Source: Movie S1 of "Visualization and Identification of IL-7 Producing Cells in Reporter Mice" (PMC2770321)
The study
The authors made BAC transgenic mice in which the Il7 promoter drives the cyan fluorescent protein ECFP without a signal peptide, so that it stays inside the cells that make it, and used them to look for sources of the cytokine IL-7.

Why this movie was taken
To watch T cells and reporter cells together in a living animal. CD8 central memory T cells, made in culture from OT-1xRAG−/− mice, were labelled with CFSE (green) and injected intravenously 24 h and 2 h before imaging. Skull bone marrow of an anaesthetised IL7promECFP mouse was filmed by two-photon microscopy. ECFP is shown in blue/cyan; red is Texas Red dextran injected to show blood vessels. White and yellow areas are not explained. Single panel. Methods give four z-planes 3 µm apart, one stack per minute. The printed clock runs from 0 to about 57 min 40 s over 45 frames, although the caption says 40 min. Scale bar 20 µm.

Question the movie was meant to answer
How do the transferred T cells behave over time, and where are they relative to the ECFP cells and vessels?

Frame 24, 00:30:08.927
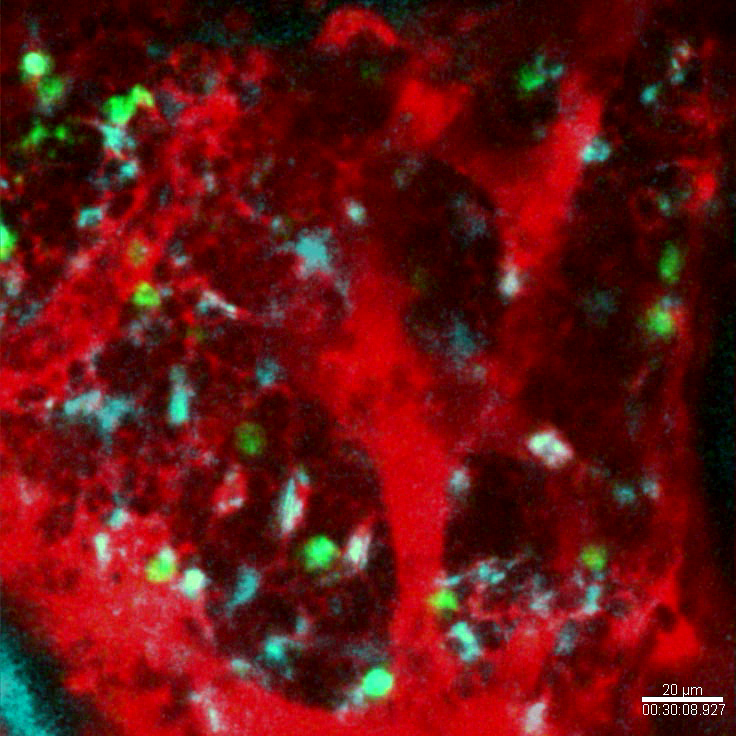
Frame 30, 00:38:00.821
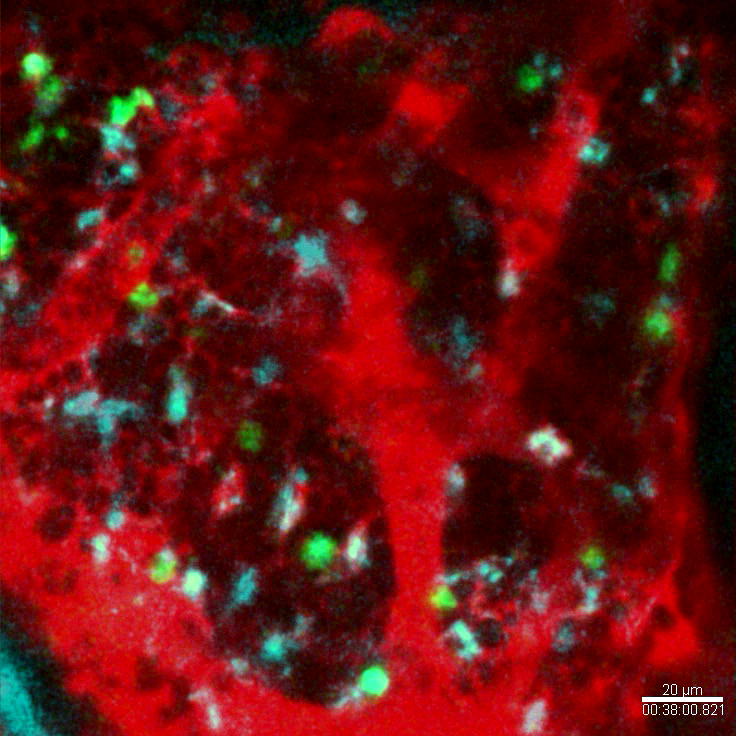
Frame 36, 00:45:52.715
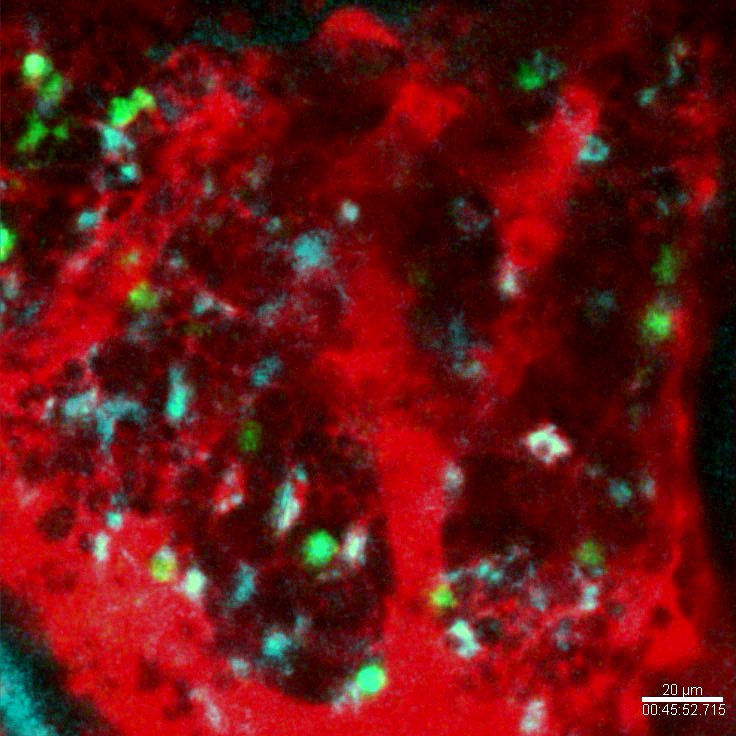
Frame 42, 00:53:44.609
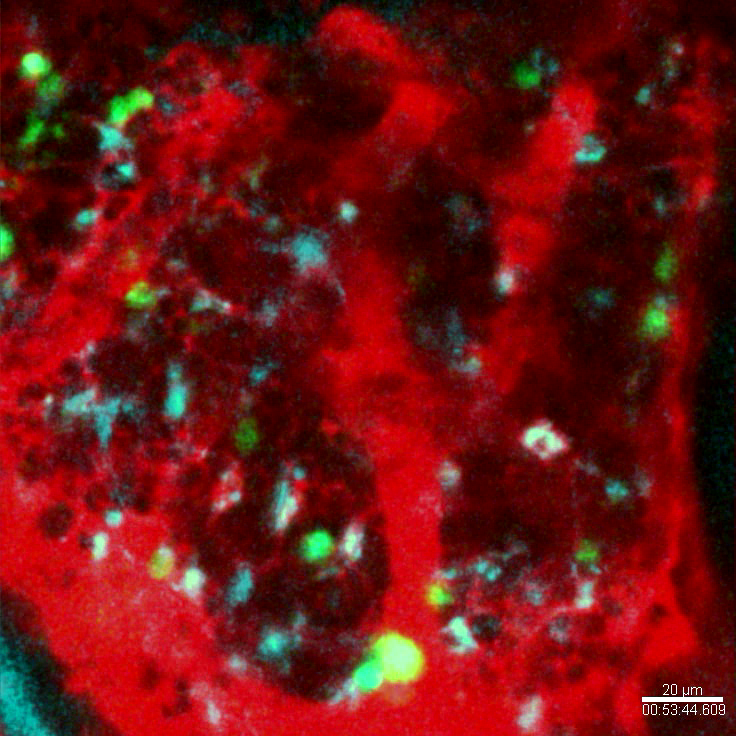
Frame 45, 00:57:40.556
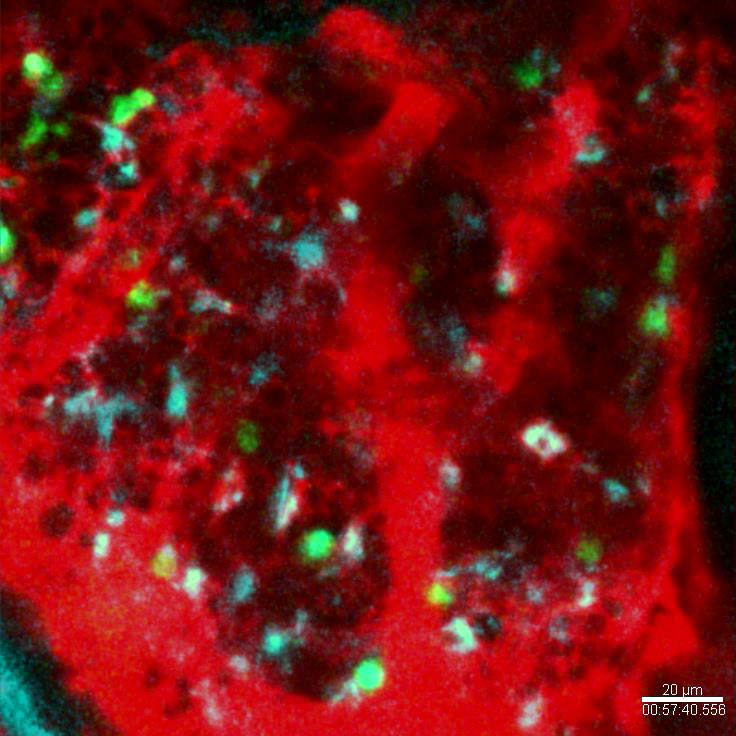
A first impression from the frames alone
Oversized, very bright cell travels through the sinusoid, stepwise, and vanishes. Seen: a round cell about 12 µm wide, bright in several channels, is absent in frame 41. In frame 42 it touches the T cell lodged at the lower sinusoid wall, in frame 43 it has entered the central channel, and by frame 45 it is gone. The earlier notes put the net steps at about 8 and 10 µm per 79 s. Lodged neighbours do not change, so a focal jump is unlikely. Inference: it is a crawling or intermittently arrested intravascular cell, possibly a T cell blast, a doublet or an autofluorescent phagocyte. It is the only sustained intravascular movement in an otherwise sessile population.

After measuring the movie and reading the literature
Bright dye-labelled cell pauses in marrow vessel, leaves
Near the end of the movie one very bright object, coloured like the injected dye-labelled cells, is caught at three places about 10 µm apart inside a bone-marrow blood vessel over roughly two and a half minutes and then disappears, which an injected cell or small clump lodging briefly would explain.

What could not be tested comes first. There is one event in one recording, with no raw z-planes, no cell marker and no flow measurement. Identity and mechanism below are inferences.

Transferred T cells reach marrow through the blood, so an occasional labelled cell passing through a sinusoid is expected. The 10 of 10 green-dominated blobs I followed stayed within about 3 µm from frame 14 to the end. One object did not. It is absent in frame 41, lies beside a lodged T cell at the mouth of a narrow channel in 42, moves up in 43, is inside the channel in 44, and is gone in 45. Steps are about 8.8 and 10.6 µm per 79 s. No similar object was detected in the other 42 frames, and the channel is back to background in 45. It is real and most likely one object.

Two parts of the description need correcting. Size: green is about 70% clipped. The blue channel gives 8.6-10.3 µm, against 5.1-7.2 µm for unmerged lodged cells. Brightening two lodged cells tenfold and clipping them gives 9.0 and 7.5 µm, so brightness accounts for most of the width; two of three frames remain 1.1-1.4 times wider. Colour: the whitish centre resembles other clipped pixels. The rim's blue/green ratio (0.42, 0.34, 0.19) lies within the green-dominated group (10 of 38 blobs) and below the other 28. This favours CFSE over ECFP or broad autofluorescence. It cannot separate a T cell from a phagocyte holding CFSE debris or a dye clump.

Its average speed, 0.12 µm/s, is over 800 times below published sinusoid flow, so it was held or braked if this vessel was perfused. Steady drift would have left it in view in 41 and 45, so arrival and departure were faster or out of the imaged depth. Brief lodging where the lumen narrows, then release, is the simplest account. Crawling is possible. Flow direction is not visible, so "upstream" cannot be claimed.

It is not the vessel's only lingering body: an unlabelled dark one occupies the same junction in 37-39, and others come and go earlier. Lobes and a dark lower edge leave a doublet or clump open.

The source text does not mention the event; Table S1 was unavailable; Movie S2 is the same recording, ending earlier. Rounded memory CD8 cells with transient sinusoid contacts are described in liver. What remains new is one unmarked example in marrow, so interest is low.

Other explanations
- Host phagocyte carrying CFSE debris and crawling inside the vessel; 12%. For: very bright, slightly wide; about 7-8 µm/min is a plausible crawling speed. Against: rounded, no protrusions seen; absent from the places steady crawling predicts in 41 and 45. No marker test possible.
- Free dye aggregate or debris; 9%. For: extreme brightness, green-dominated rim. Against: last injection 2 h earlier (time of the dextran injection not given); cell-like size. Not excluded.
- Three different cells caught by chance; 4%. For: some frame-to-frame change in rim ratio and shape. Against: no similar object in the other 42 frames; one-way progress.
- Broadly autofluorescent or ECFP-positive cell; 4%. Against: rim ratio below all 28 bluer or whiter blobs.
- Focus shift or rendering artefact; 2%. Against: neighbours unchanged. The display clips, but does not create the object.
- Megakaryocyte fragment and others; 1%. Large protrusions enter calvarial sinusoids (PMC6211653), but should not carry CFSE.
- Slow drift in nearly stopped flow would change the mechanism, not the identity. Other lumen contents change between frames, but flow was not measured, so this is open.

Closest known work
- Nearest: PMC7527534 (passages read), liver review. CD8 effector-memory T cells are rounded and move freely in vessels with occasional transient contacts with sinusoid lining; resident-memory T cells crawl. Same: rounded memory-type CD8 cell staying briefly in a sinusoid. Differs: liver, many marker-identified cells. Left as new here: only the organ and one unmarked example.
- PMC7156750 (passages read): calvarial sinusoids flow at 0.1-0.3 mm/s and are 14-28 µm wide; transferred GFP+ leukocytes leave vessels within 90 min. Benchmark only.
- PMC6446728 (passages read): calvarial imaging of leukaemia cells and dextran-filled vessels. Differs: malignant cells, mobilisation.
- PMC6211653 (passages read): megakaryocyte protrusions in marrow sinusoids. Differs: cell type, label.
- The source's reference 38 on TCM homing to marrow is the likely direct precedent. Searches did not find it and I have not read it, so it is only a lead.

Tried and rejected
- Red "dextran shadow" (41-49 px dip) as proof of a large body in the lumen: rejected. Core red (about 175) resembles other clipped pixels, so it may be colour mapping, and my control found many red dips in the same lumen in frames 9-39 without the object.
- Green width as true size: rejected, about 70% clipped; brightness-only test explains most of it.
- My earlier statement that the rim holds less blue than even the lodged CFSE cells: withdrawn; 0.19-0.42 lies inside their range.
- Texas Red uptake as the cause of yellow: unproven; rim red (about 174-206) is at or below lumen red.
- Movie S2 as a replicate: rejected.
- The dark body of frames 37-39 as the same object: no support; the lumen is clear in 40.

